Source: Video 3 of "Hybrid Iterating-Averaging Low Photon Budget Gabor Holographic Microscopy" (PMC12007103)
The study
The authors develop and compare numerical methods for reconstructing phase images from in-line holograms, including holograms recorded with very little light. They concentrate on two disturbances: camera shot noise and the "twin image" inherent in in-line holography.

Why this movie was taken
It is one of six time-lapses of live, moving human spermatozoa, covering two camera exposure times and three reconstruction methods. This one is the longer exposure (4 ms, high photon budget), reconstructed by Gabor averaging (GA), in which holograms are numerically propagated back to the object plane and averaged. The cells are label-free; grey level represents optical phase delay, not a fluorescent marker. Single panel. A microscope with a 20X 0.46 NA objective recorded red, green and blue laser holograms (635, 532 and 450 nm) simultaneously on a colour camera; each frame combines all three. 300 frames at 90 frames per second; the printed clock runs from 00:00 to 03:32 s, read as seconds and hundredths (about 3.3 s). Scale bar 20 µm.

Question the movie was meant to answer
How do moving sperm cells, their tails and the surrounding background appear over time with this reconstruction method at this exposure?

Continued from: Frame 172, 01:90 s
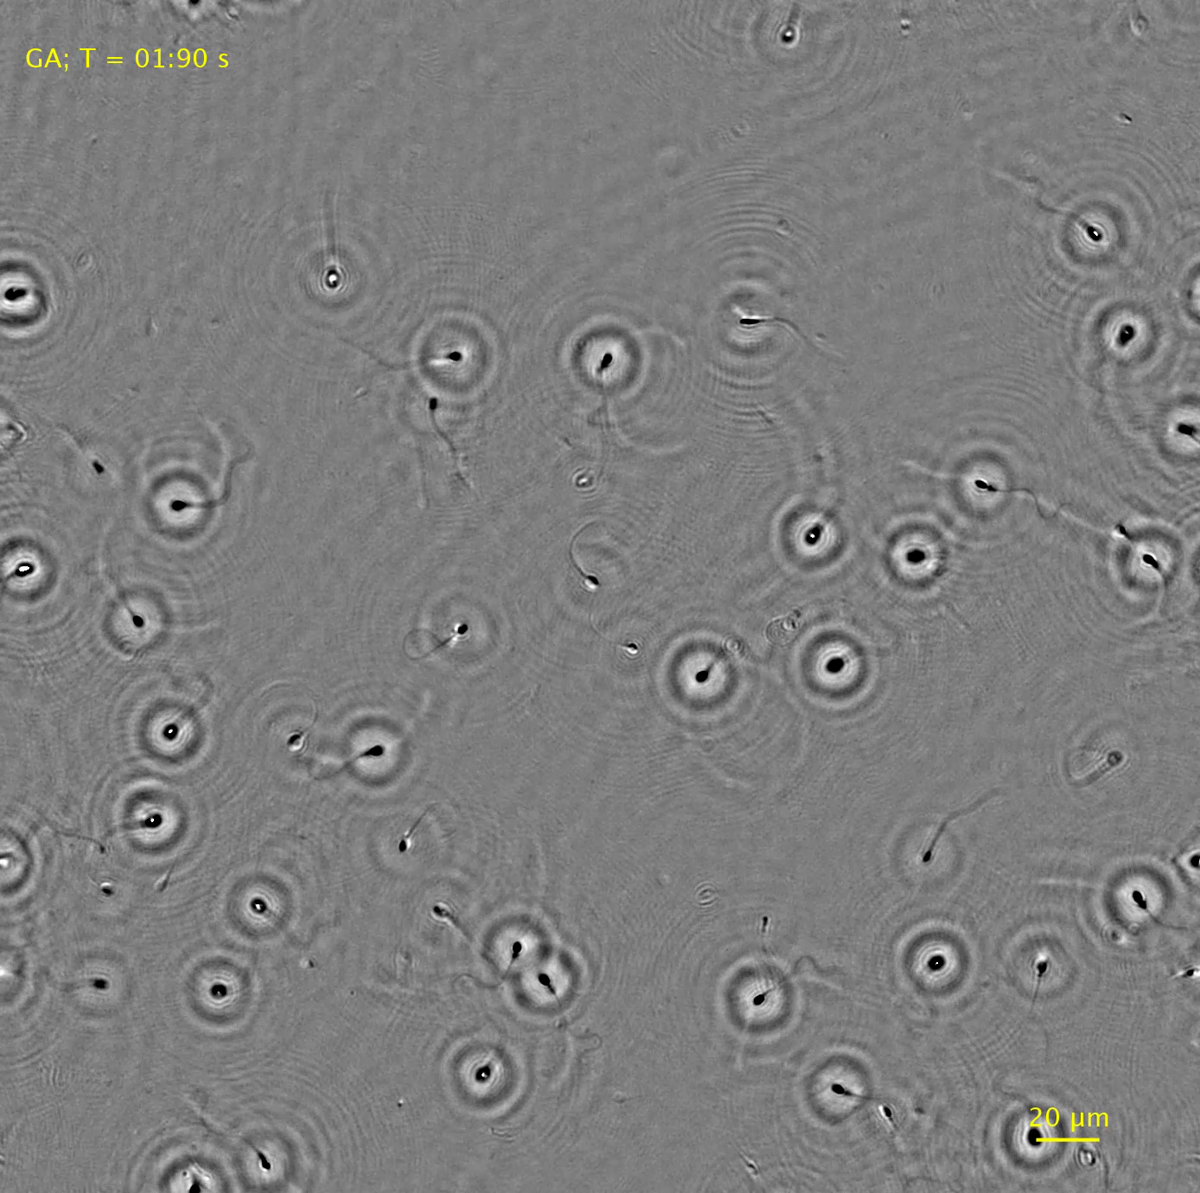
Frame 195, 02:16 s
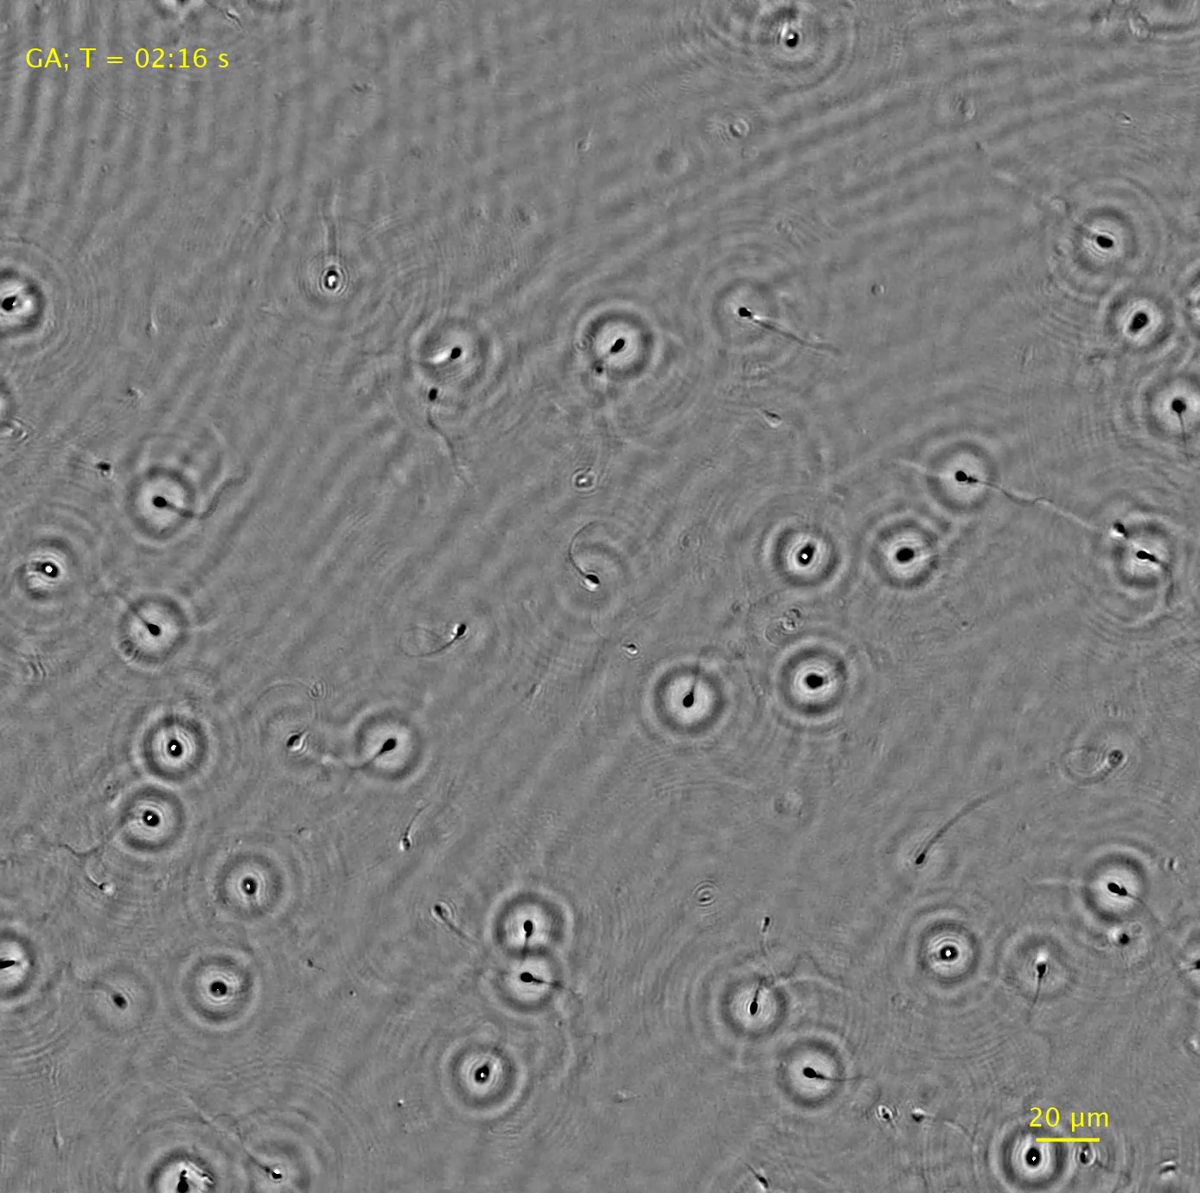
Dynein keeps driving the swimmers at about 15–40 µm/s net, and brief encounters do not stop them. The two lower-central sperm stay about 13 µm apart for most of the interval, then part to about 15 µm, each advancing 6–8 µm on its own heading. This supports a chance crossing rather than attraction. At lower right, the sperm leaving its nearly stationary neighbour widens the gap from about 17 to 27 µm.

The lower-left head shows one full excursion: it swings about 5–6 µm, turns bright-centred, then nearly returns and darkens as bends run along its tail. The tail beyond is free to sweep, so bending probably rocks or rolls a held head, here within about 0.26 s.

At right, the folded tail keeps alternating between hairpin and rounded loop, about twice in this interval, while the head stays put, so the fold is part of a beat, not a fixed kink. The looped tail left of centre narrows further, then uncurls as its rings fade; rocking and active bending remain hard to separate.

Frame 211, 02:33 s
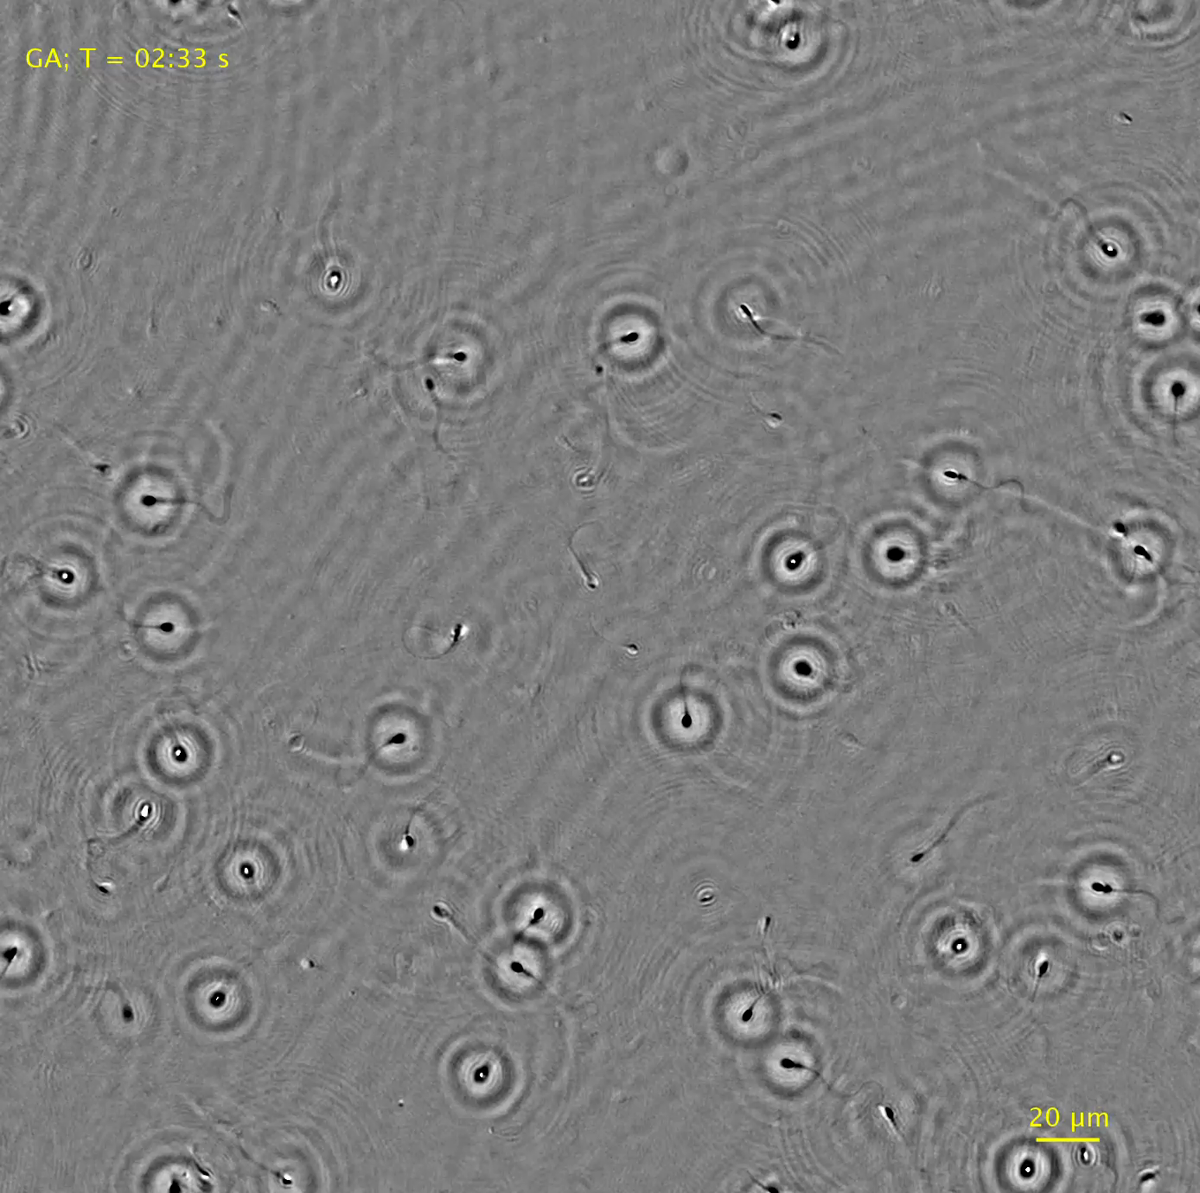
Dynein-driven beating now becomes legible as a rhythm in swimmers and anchored cells. In the lower of the two lower-central sperm, the head swings from near-horizontal to steeply tilted and back, then repeats, about once per 0.1 s. The swimmer heading down just right of centre yaws about every 0.09–0.1 s while gaining 6–7 µm. These swings, near 10 per second, probably mark individual beats, although rolling can also make a projected head oscillate; their sideways forces largely cancel while thrust accumulates. Swimmers make roughly 15–40 µm/s net.

The central sperm alternates between an arched and a straighter tail, about once per 0.13 s, with its head nearly fixed. Its motor therefore cycles only slightly more slowly, so adhesion, not a stalled axoneme, best explains its lack of progress.

At right, the rounded loop again alternates with a hairpin at about 7 per second, showing that this cell too beats without propelling itself. The two lower-central swimmers continue to part, now about 18 µm.

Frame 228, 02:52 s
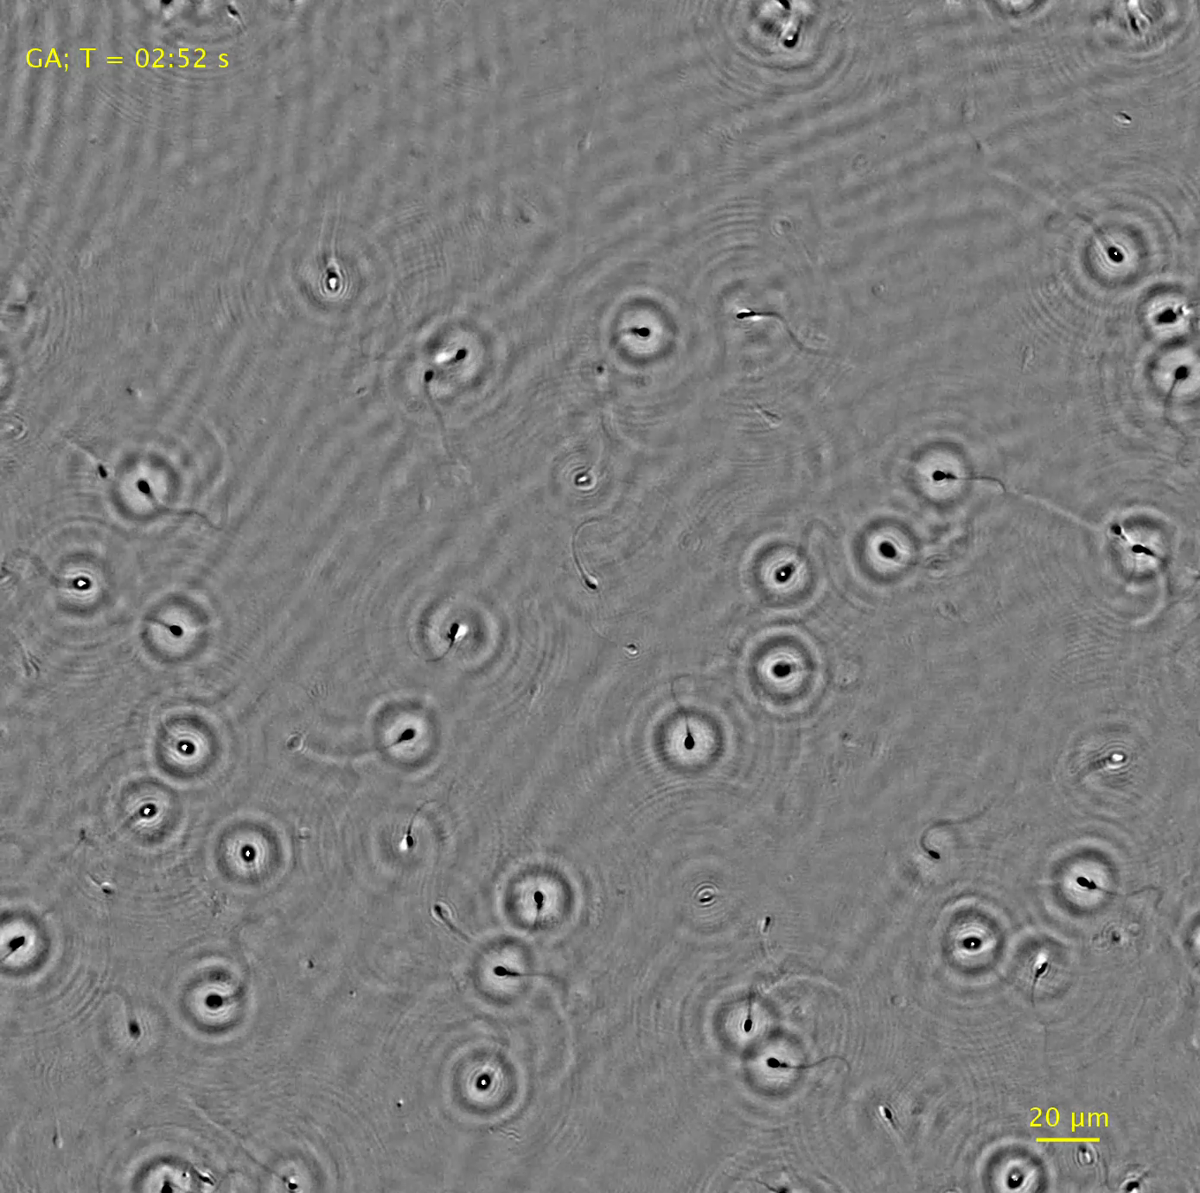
Swimmers keep converting beats into thrust, gaining roughly 3–7 µm (about 15–36 µm/s net), and the two lower-central sperm part from about 18 to 26 µm. Beat tempo varies between cells: the swimmer heading down just right of centre still yaws about every 0.08–0.1 s, but the lower-central pair tilt again after nearer 0.11–0.15 s, so the tempo is better read as roughly 7–11 per second.

At lower right, a nearly straight flagellum holds its shape for about half the interval, then curls into a hook within about 0.1 s while its head shifts some 5 µm sideways and partly back toward the tail. This probably reflects one strong, asymmetric bend, the loading half of the slow stroke that carried this cell forward earlier.

The central sperm still cycles its tail between narrower and broader arcs around a fixed head, which fits adhesion with a working axoneme. The looped tail left of centre narrows as its head rings strengthen, fitting slow rocking, rolling or active bending.

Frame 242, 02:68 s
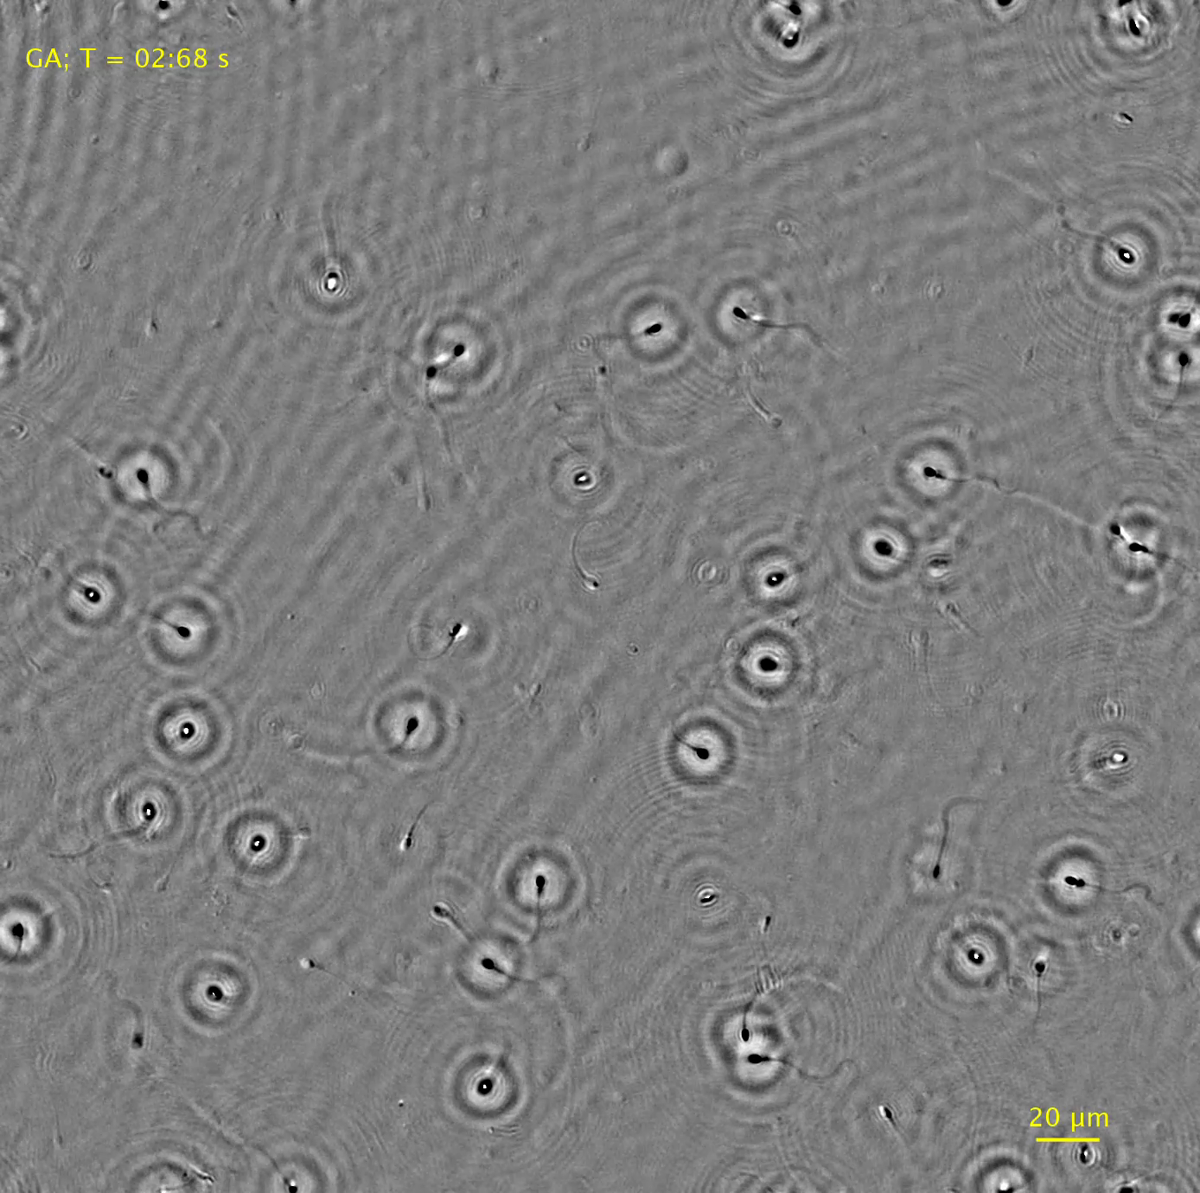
Dynein keeps the swimmers advancing about 3–6 µm, or roughly 15–36 µm/s net. The two lower-central sperm part from about 26 to 31 µm, while two others toward the lower right close from about 14 to 8 µm as one crosses in front of the other. Their headings differ, so this is probably another chance crossing. The swimmer heading down just right of centre swings its head again after about 0.1 s, so its beat tempo is holding.

At lower right, the hooked flagellum stays bent for about 0.08 s, then largely straightens within 0.06 s, leaving a distal hook as the head moves about 6 µm away from the tail and ends ahead of where it was before the bend. Unlike the swimmers' smooth rhythm, it pauses and then releases: probably a slow, asymmetric beat whose opening phase supplies the thrust.

The central sperm straightens its tail and arches it again around a fixed head, so its motor still cycles. The looped tail widens as its head rings fade, again compatible with rocking or active bending.

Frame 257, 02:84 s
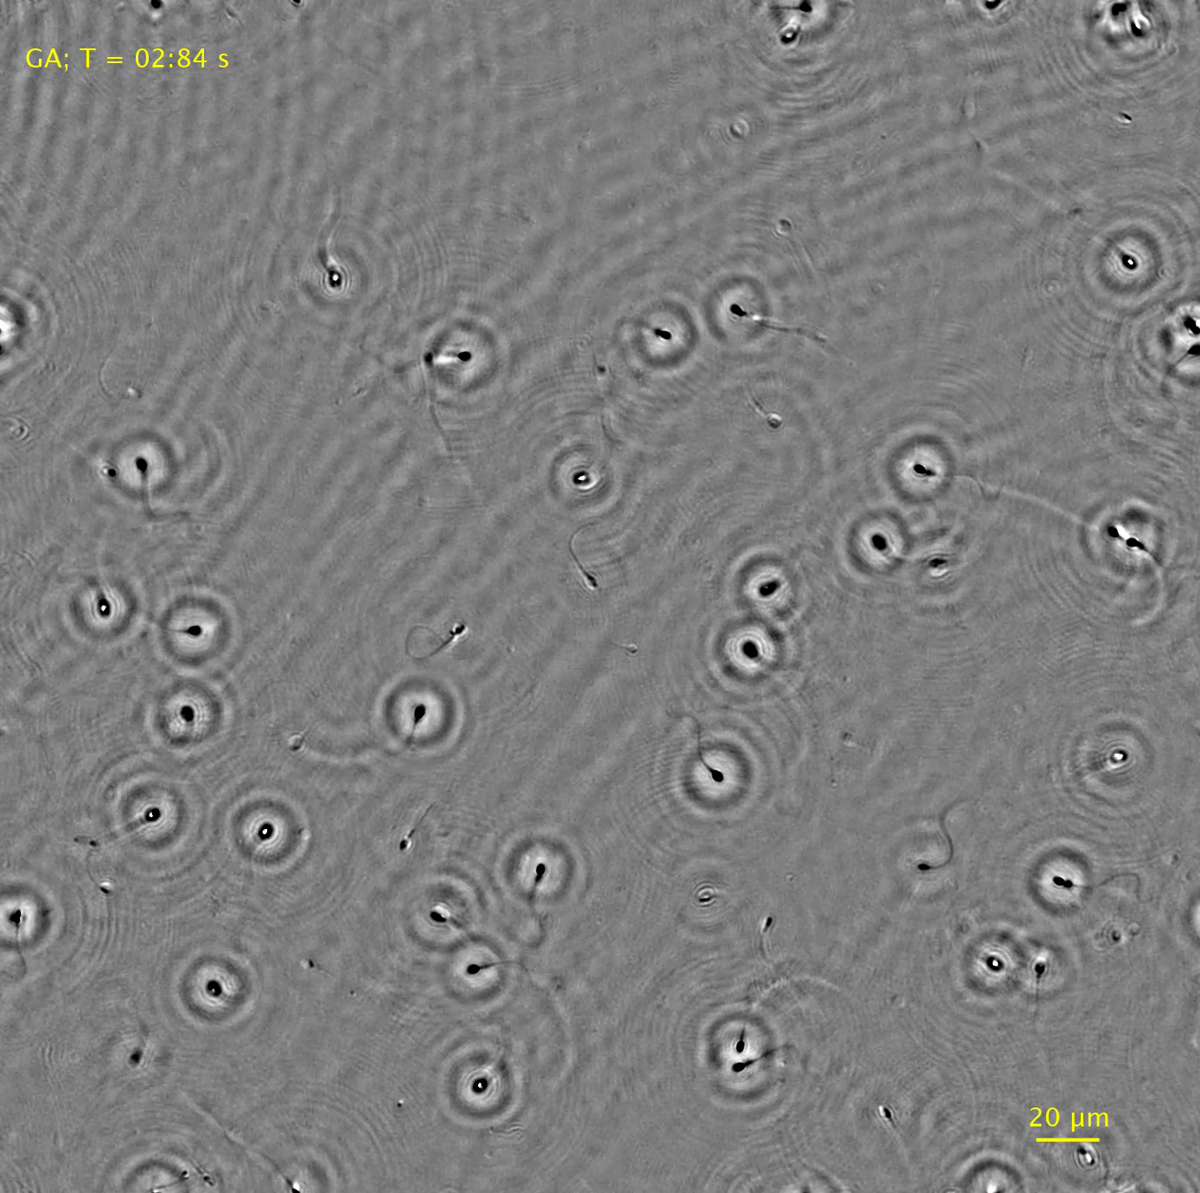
Dynein-driven beating keeps the swimmers moving, mostly about 3–7 µm over this interval (roughly 15–45 µm/s net). The sperm heading down just right of centre gains about 7–8 µm, partly head swing, and returns to its flattest tilt after about 0.1 s, so its beat tempo holds. The two lower-central swimmers part further, from about 31 to 38 µm. The crossing pair toward the lower right closes to about 6 µm, but both heads still advance, with no sign yet of sticking.

At lower right, the flagellum that had straightened bends again, now to the other side, into a deep S-shaped curve, swinging its head nearly sideways by about 4 µm. Elastic recoil could explain the earlier release, but not this renewed bending, so a slow active beat fits better.

The looped tail closes into a sharply outlined, self-crossing loop as its head rings fade, repeating what it did about 1 s earlier. The rings fade midway through each change and return at both extremes, as expected if they mark departure from the cell's average pose, which background subtraction cancels; they need not report depth.

